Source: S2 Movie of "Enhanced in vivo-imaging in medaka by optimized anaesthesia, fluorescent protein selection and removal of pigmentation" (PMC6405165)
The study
The authors work on three practical problems of imaging living fish: which fluorescent protein to use, how to keep the animal still, and how to deal with pigment that absorbs or reflects light or is auto-fluorescent. For the pigment part they use CRISPR/Cas9 to target pigment genes, among them oca2, which they describe as a key gene for melanin formation and for carotenoid deposition in xanthophores.

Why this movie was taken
It accompanies the pigment-gene part and follows one embryo of each genotype over development. Left panel: wild-type. Right panel: oca2-/- mutant. The images are greyscale and look like transmitted light (the caption does not give the imaging mode); no fluorescent marker is mentioned. The two embryos lie in different orientations. The printed clock runs from 00:00 h to 113:30 h; the frame interval, the starting stage and the scale are not stated.

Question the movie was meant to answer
How do a wild-type and an oca2-/- embryo compare in development and in pigmentation over this period?

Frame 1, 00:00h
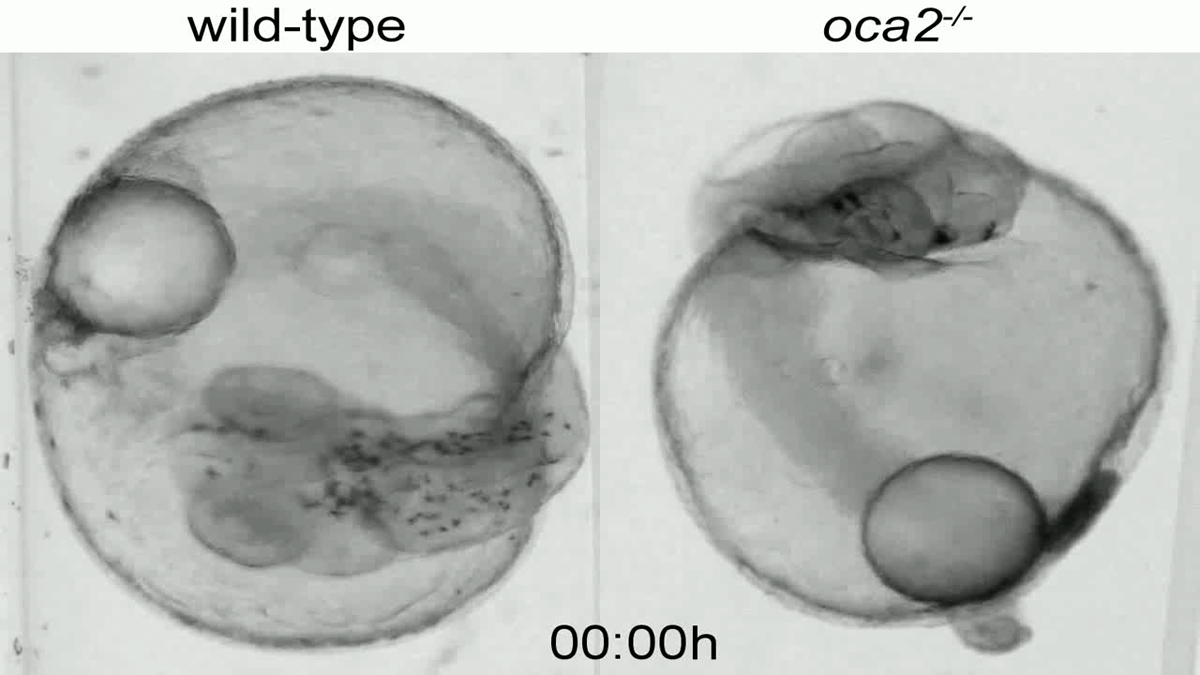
These are two medaka embryos, each growing along the surface of a large yolk sphere that feeds it and carries a lipid droplet, the big refractile ball. The wild-type shows its head from above, with paired optic cups flanking the brain, while the mutant's head is tilted sideways at the yolk margin. The broad faint band across each yolk is probably trunk and tail seen through it.

In fish generally, melanin arises in two lineages: the retinal pigment epithelium, derived from the optic neuroepithelium, and melanophores, derived from migrating neural crest. Oca2 is thought to set the ionic and pH conditions inside melanosomes that tyrosinase needs. Losing it should therefore leave pigment cells present but short of melanin. The comparison tests whether development otherwise proceeds normally.

Both embryos are in organogenesis, with brain and eyes formed, and neither has a blackened eye, so the genotypes cannot yet be separated there. Wild-type pigment cells already dot the head. The mutant also has a few dark patches around the eye and head, so darkness alone does not prove melanin: leucophores, which scatter light, also look dark in transmission. The differing views prevent a fair count of spots.

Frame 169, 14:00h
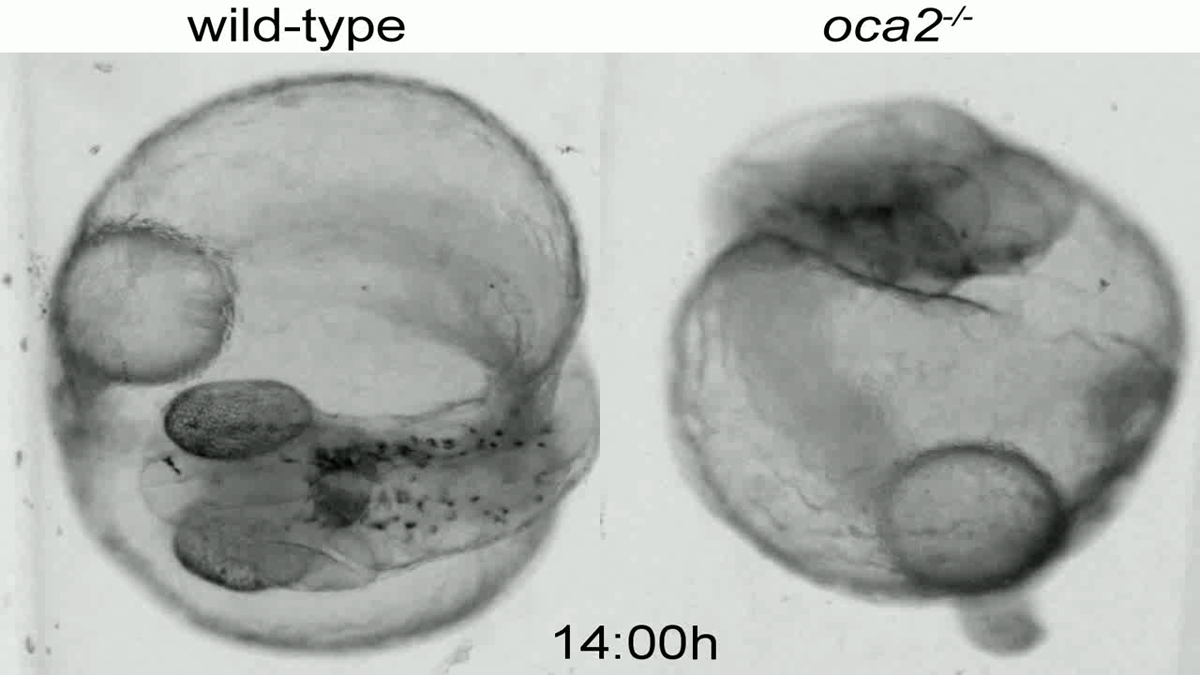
The wild-type eye is now making melanin. From about 7 h its optic cups take on a fine granular darkening, first evident along their outer margins, which then spreads over the cup and deepens to 14 h. This fits retinal pigment epithelium cells filling with melanosomes across a continuous sheet, each cell probably a grain of the mosaic. Tyrosinase-driven synthesis is the likely process, and the pigment will eventually shield the photoreceptors from stray light. The mutant head shows no comparable mosaic, only a broad, diffuse shadow that could be overlapping tissue, so loss of Oca2 is not yet proven by this view.

The mutant's circulation is probably starting. A dense dark mass that sat on the yolk surface beside its lipid droplet breaks up between about 3 and 5 h, and from about 4 to 6 h fine branching lines, probably vitelline vessels, appear across the yolk. Pooled blood cells being swept into new vessels would do this, although flow is not resolved and yolk contraction could also spread the mass. In medaka, circulation starts at the 18-19-somite stage (PMC3936829). The wild-type has a looser dark network in the matching place, which fades more slowly.

Wild-type head pigment cells darken and gather along both sides of the hindbrain, while one near the snout, which moves with the head, becomes strongly branched.

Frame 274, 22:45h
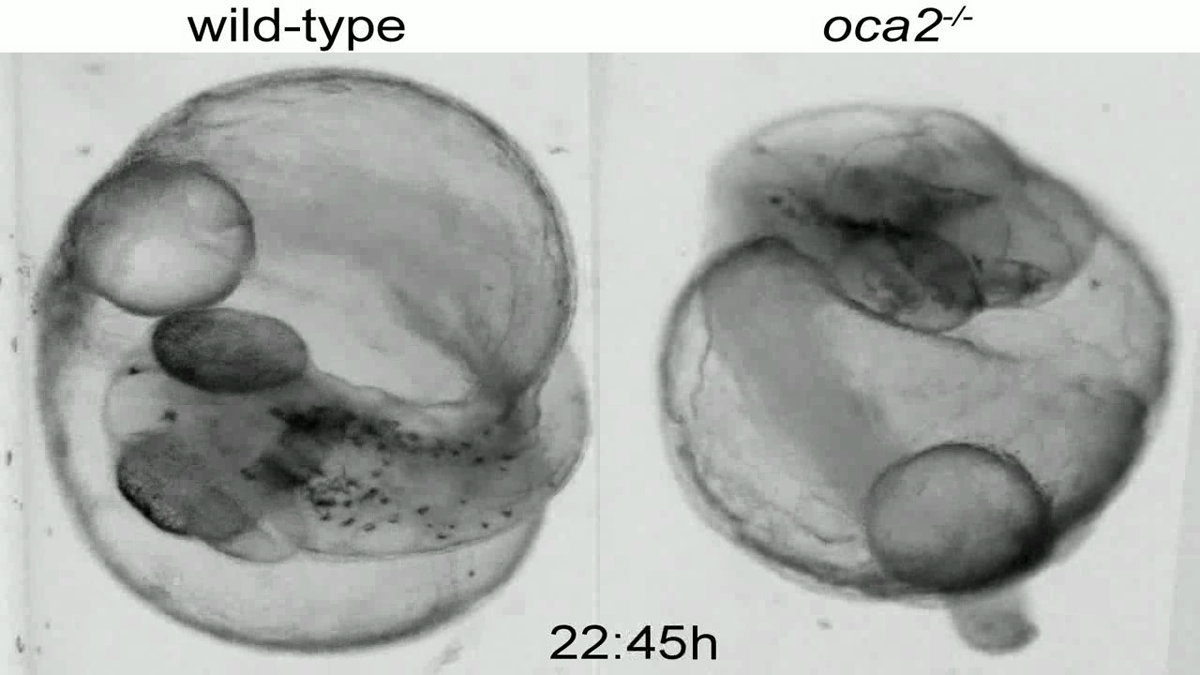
The wild-type retinal pigment epithelium keeps loading melanin, but slowly: the snout-side half of the eye beside the lipid droplet falls from about 39% to 33% of background brightness between 14 and 22:45 h, while its trunk-side half barely changes. The grain of the sheet stays sharp to about 22 h and softens only after the last head shift, more likely from focus than from grains merging. The other eye stays paler over its centre and dark along its outer margin; as the head is tilting, that may reflect viewing angle rather than slower synthesis.

In the mutant, the head shifts between 21:15 and 22:45 h, and rounded, sharp-edged outlines, probably eye structures, show through without a granular dark coat. This strengthens the case for blocked melanin in the eye and suggests that the earlier shadow was largely overlapping tissue. A short row of small rounded spots also appears behind the eye, where the ear should lie; some could be otoliths rather than pigment cells.

The wild-type snout pigment cell, strongly branched at 14 h, is mostly compact from about 15:30 h, perhaps by retracting its branches or gathering its pigment. A second, thin branched mark beside it stays still while the head slides past, so it is not a cell of the head. The eye shifts by roughly a sixth of its length between successive 15-minute images, so embryo movements or yolk contractions are vigorous.

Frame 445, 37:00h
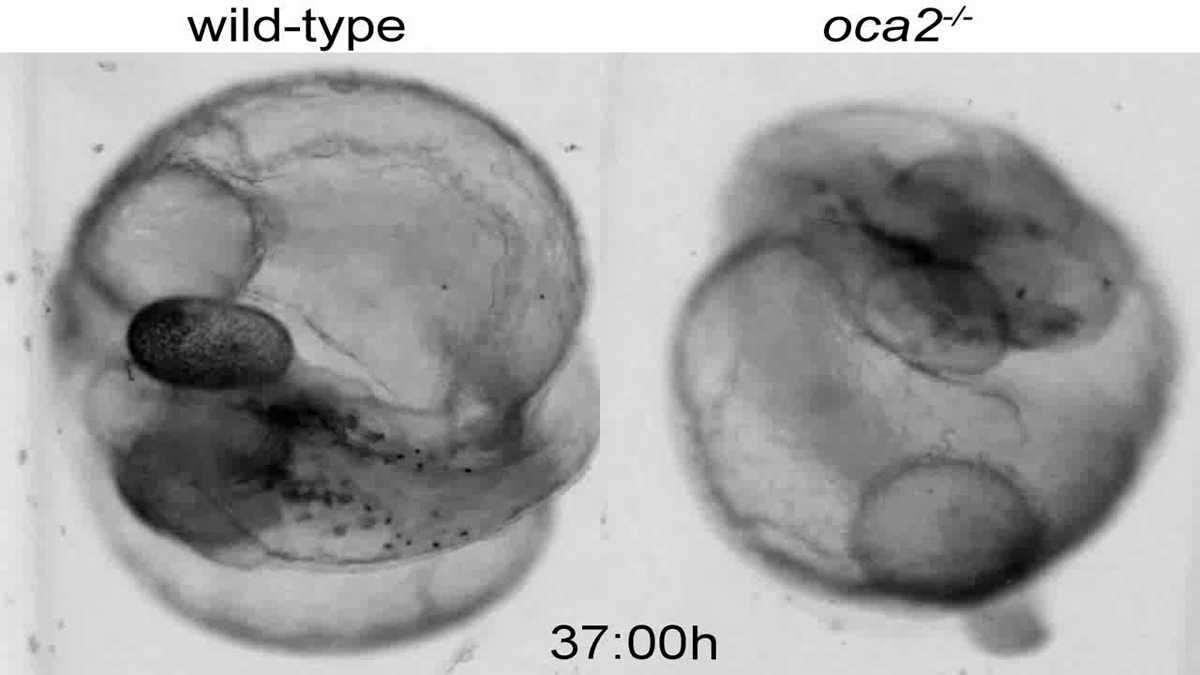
The wild-type retinal pigment epithelium darkens steadily but is not yet opaque. In the eye beside the lipid droplet, the snout-side half leads throughout, falling from about 33% to 21% of background brightness between 22:45 and 37 h, while the trunk-side half is still near 35%. This is as expected if cells keep adding melanin to an already formed sheet and some start or run ahead of others, although eye tilt could exaggerate the difference. Fine pale flecks remain; they may be thinly pigmented spots or reflective material on the surface. The second eye also darkens, but it drops out of focus as the head rolls, so its rate cannot be compared.

The mutant eye stays translucent: its rounded outline still shows tissue behind it, with no granular coat. More than a day after wild-type pigmentation began, a short delay is less likely than a lasting loss of melanin synthesis, although matched staging is assumed. The dark streak beside this eye persists, its cell type unresolved, and the small rounded spots behind it keep their places, which favours ear structures for some of them. Thin lines, probably vitelline vessels, become clearer on both yolks, suggesting that both circulations are developing.

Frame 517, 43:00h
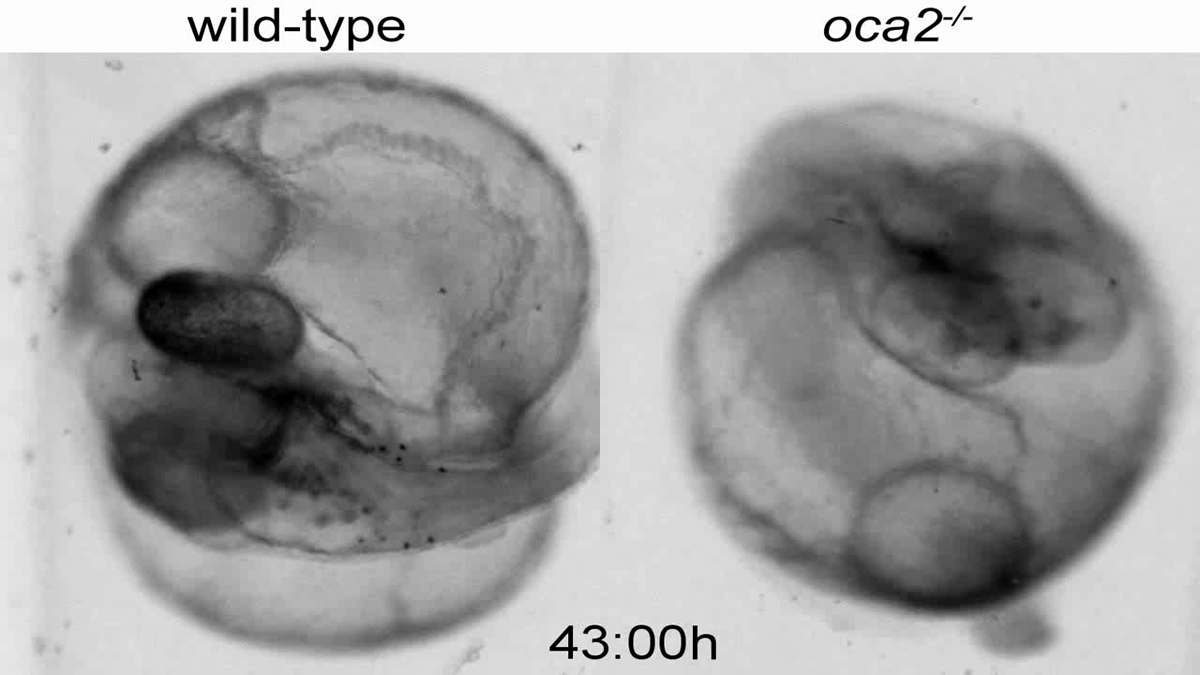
The wild-type retinal pigment epithelium is still loading melanin at an undiminished pace. In these six hours the eye beside the lipid droplet falls from about 21% to 16% of background brightness in its snout-side half and from about 35% to 27% in its trunk-side half, so the lagging half is now changing most. Thickening head tissue and the eye's shift after 41 h may add to this. The pale flecks fade, but so do the edges of the pigment cells beside the hindbrain, so blur probably accounts for much of it rather than thin spots filling.

The thin branched mark beside the snout stays almost fixed while the eye moves past it, so it probably lies on the yolk surface, egg envelope or mount. The true snout pigment cell can no longer be told apart here.

The mutant eye remains translucent, with no pigment mosaic, further weakening a simple delay. A line crossing its yolk from beside the eye becomes thicker and more continuous, probably a vitelline vessel widening or filling with blood, though focus could contribute. If so, circulation is maturing while eye melanin remains absent.

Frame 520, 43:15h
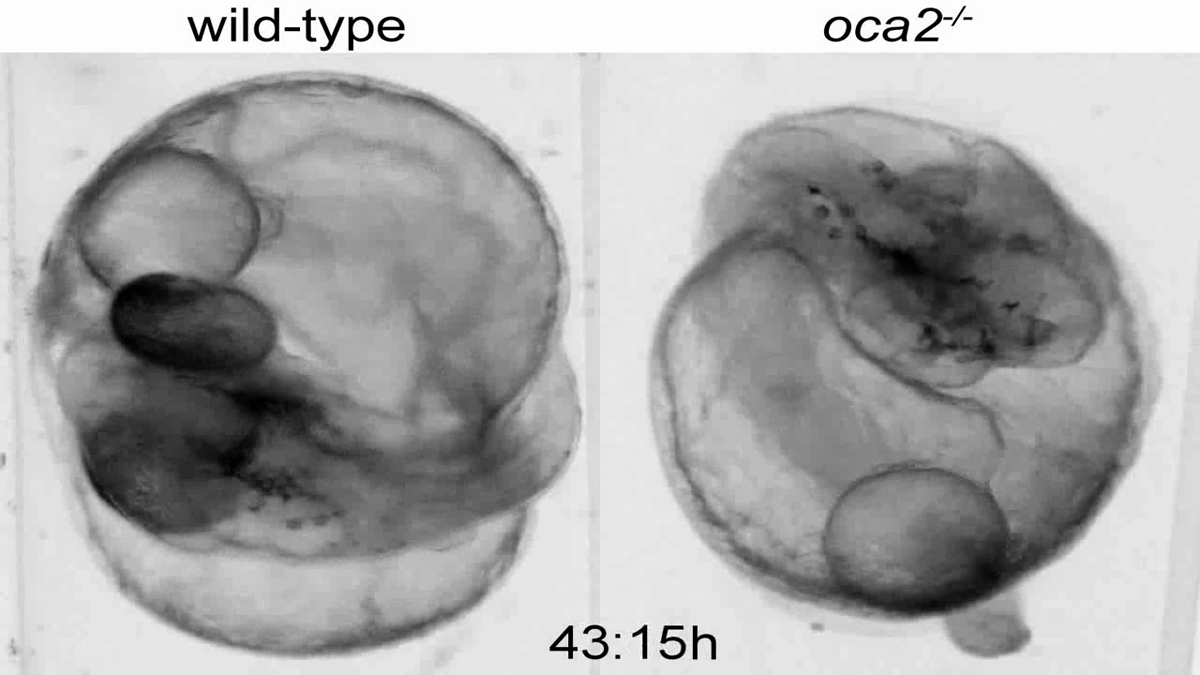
Neither embryo visibly developed in these 15 minutes. Both shift the same way at once and a different depth comes into focus, so the break reflects repositioning and refocusing of the microscope rather than sudden pigment synthesis or migration.

The new plane does clarify the mutant. Its head carries discrete, very dark cells, some compact and some branched, along the brain and around the eye. They are probably leucophores, whose light-scattering contents look dark in transmission, although residual melanin cannot be excluded. Behind the eye, two rounded bodies with a darker rim sit side by side in the ear region; these are probably otoliths, so not every dark spot on this head is a pigment cell. The eye itself remains translucent, so the missing dark retinal coat is not just a focus artefact.

In the wild-type, the second eye now shows pale flecks in its dark coat, supporting pigmentation of both eyes. The fixed mark beside the snout disappears, as do several crisp dots over the hindbrain and trunk, while softer round cells beside the hindbrain stay in place. The lost dots probably lie in a more superficial layer, so some of the spots I counted as hindbrain pigment cells may not belong to the head.

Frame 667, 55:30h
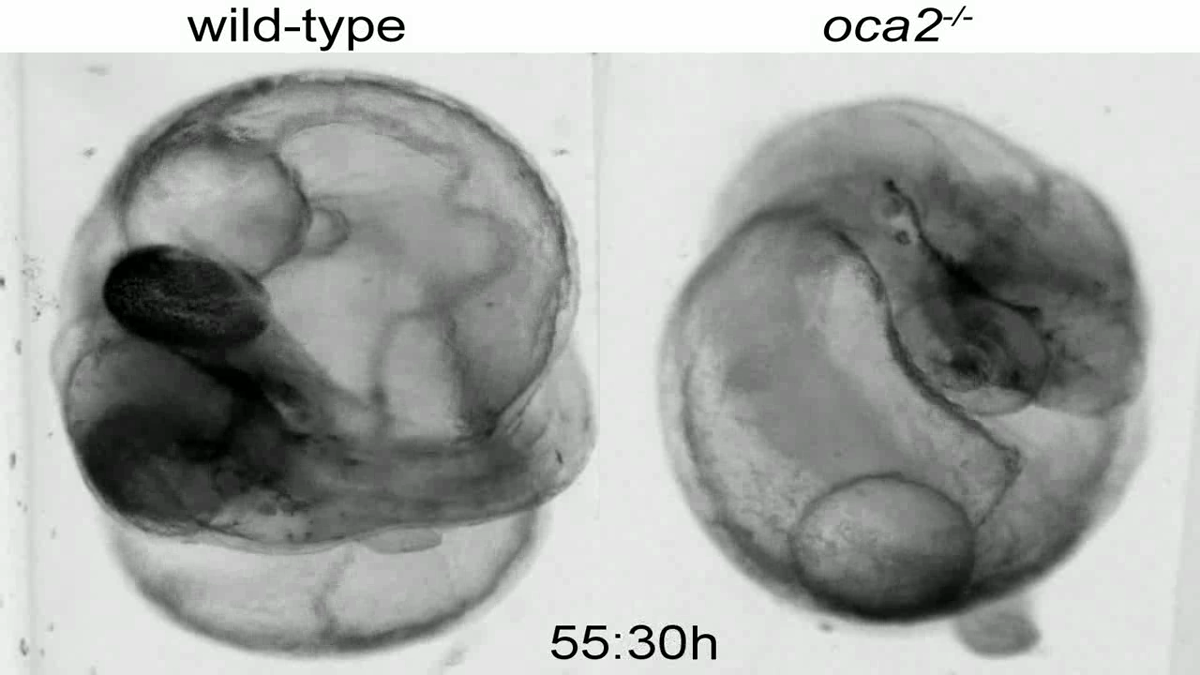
The wild-type retinal pigment epithelium completes its dark coat: the half of the eye nearest the trunk, still at about 27% of background brightness at 43:15 h, falls to about 15% by 55:30 h, and the snout-side half to about 11%, so nearly the whole eye is black. Pale flecks shine across it. They may be reflective material over the pigment, perhaps early iridophores; in medaka, guanine pigment is seen in the eye from 3 days after fertilization (PMC5386883).

The wild-type also becomes much calmer. Its eye jumps by about 9 pixels per 15-minute step until about 48 h and by under 4 afterwards, a fall to roughly 3% of eye length. Weakening yolk contractions could explain this, but the movie does not show the cause; the mutant keeps shifting.

The mutant eye, turned to a clearer view by head movement late in the interval, shows concentric rings, probably the lens and its surrounding cup. Eye structure has therefore formed while the retinal coat remains unpigmented. The two probable otoliths behind it stay in view, and dark cells persist along the head, their identity still unresolved.

Yolk vessels become bolder in both embryos, consistent with maturing circulation. A small flap emerging beside the wild-type trunk from about 46 h is probably a pectoral fin bud.

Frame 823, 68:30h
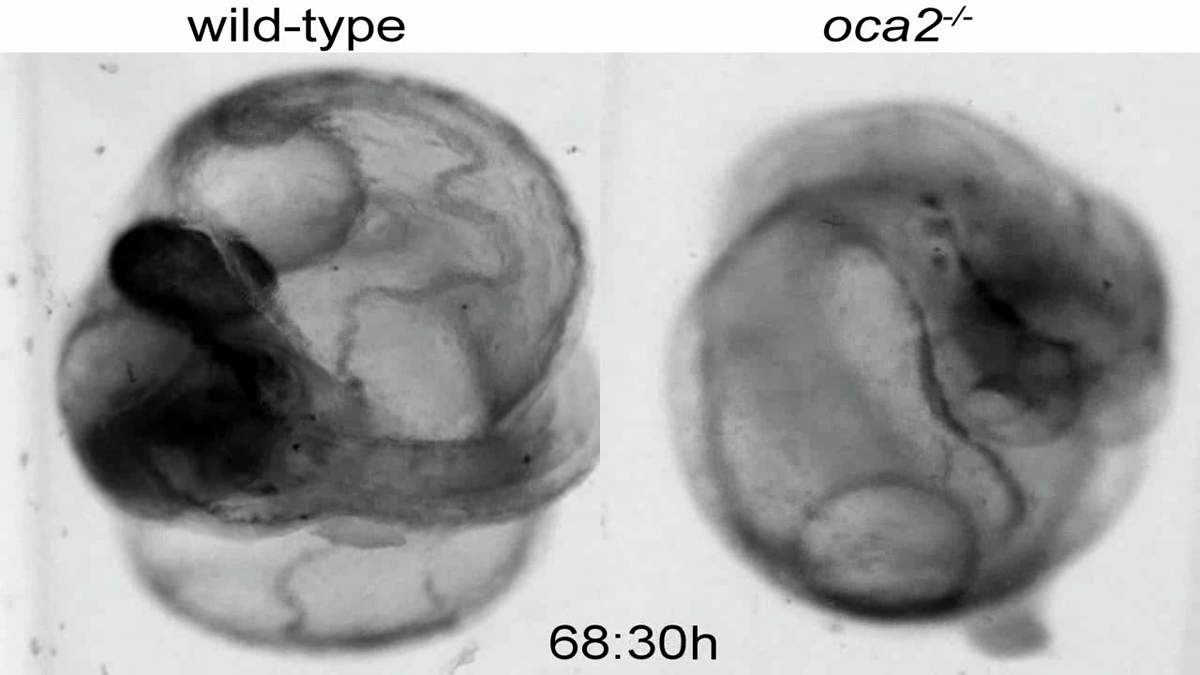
The wild-type retinal pigment coat has little left to gain: the eye stays black throughout, consistent with melanin near saturation. Its pale flecks fade gradually after about 57 h, but the superficial snout mark and crisp dots return over roughly the same period, suggesting that focus has drifted toward the surface. The flecks therefore neither support nor exclude the early iridophores I suggested. A granular strand becomes clear across the eye, probably a yolk vessel or membrane with the head shifting beneath it.

The mutant head rolls before 60 h, hiding the lens rings, yet the eye tissue that remains visible still lacks a black coat, about two and a half days after wild-type pigmentation began. Its probable otoliths remain visible, and the dark streak persists along the head, still unidentified.

The yolk vessels are remodelling: wild-type courses become more winding, while the mutant's main vessel thickens along its middle and curves more smoothly, perhaps in response to blood flow. Circulation thus appears to keep maturing without retinal melanin.

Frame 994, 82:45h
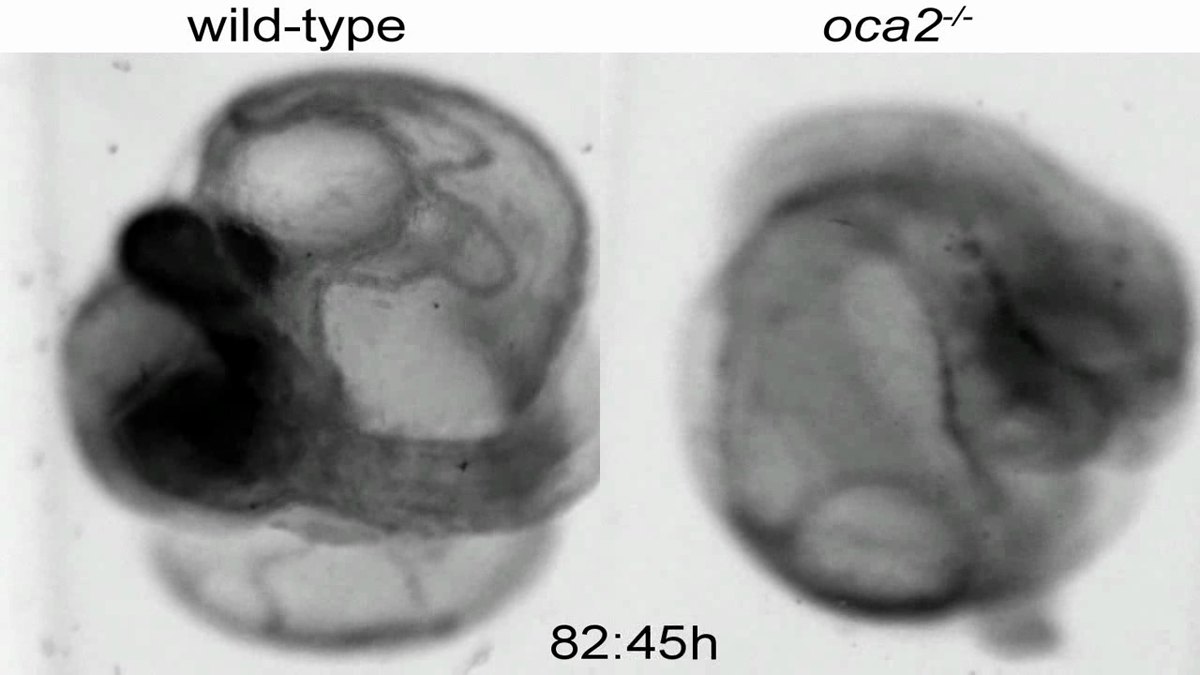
The wild-type yolk circulation keeps remodelling. A vessel beside the lipid droplet, already bent into a broad, deep wave at 68:30 h, is drawn progressively into a narrow, rounded hairpin by 82:45 h. Vessel growth or pull from the shrinking, contracting yolk could produce this; blood flow itself is not resolved. The droplet also shifts relative to the eye, so some of the change in course probably comes from yolk movement.

Wild-type retinal melanin remains near saturation in the eye beside the droplet. The second eye gradually becomes a more uniform black mass, but head rotation could add to this by stacking pigmented tissue.

The mutant still has no black retinal coat, about three days after wild-type pigmentation began, although blur now hides eye detail. Its main yolk vessel looks thinner and its far bend fades, most likely because it leaves focus, though narrowing is possible. Its earlier thickening is therefore weaker evidence of maturing circulation than I suggested.

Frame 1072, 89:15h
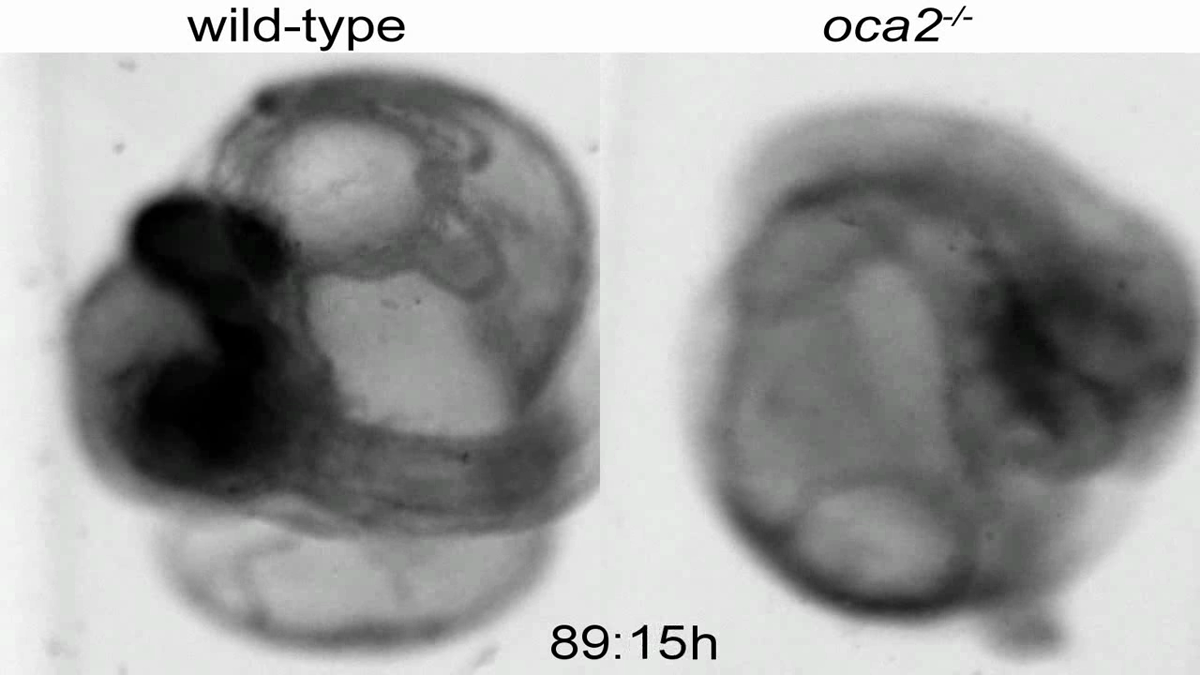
The wild-type yolk surface is still being rearranged around the lipid droplet, but its vessel loop survives. The hairpin keeps a continuous dark outline to 89:15 h, while the pale area it encloses turns grey between about 83 and 88 h and the strip between droplet and clear yolk becomes an even grey band. Overlying layers stacking up, or a slow loss of focus, probably explains the greying better than vessel regression. Late in the interval a dark vessel or fold crosses the droplet's edge, which makes the droplet look indented. Near the eye, the yolk margin gathers into fine strands.

Wild-type retinal melanin shows no measurable gain that blur could not explain, as expected near saturation. The mutant still shows no wild-type-like black coat, but the head blurs further and the shadow behind the eye deepens, so this view adds little. Its main yolk vessel fades gradually, more likely from focus loss than regression.

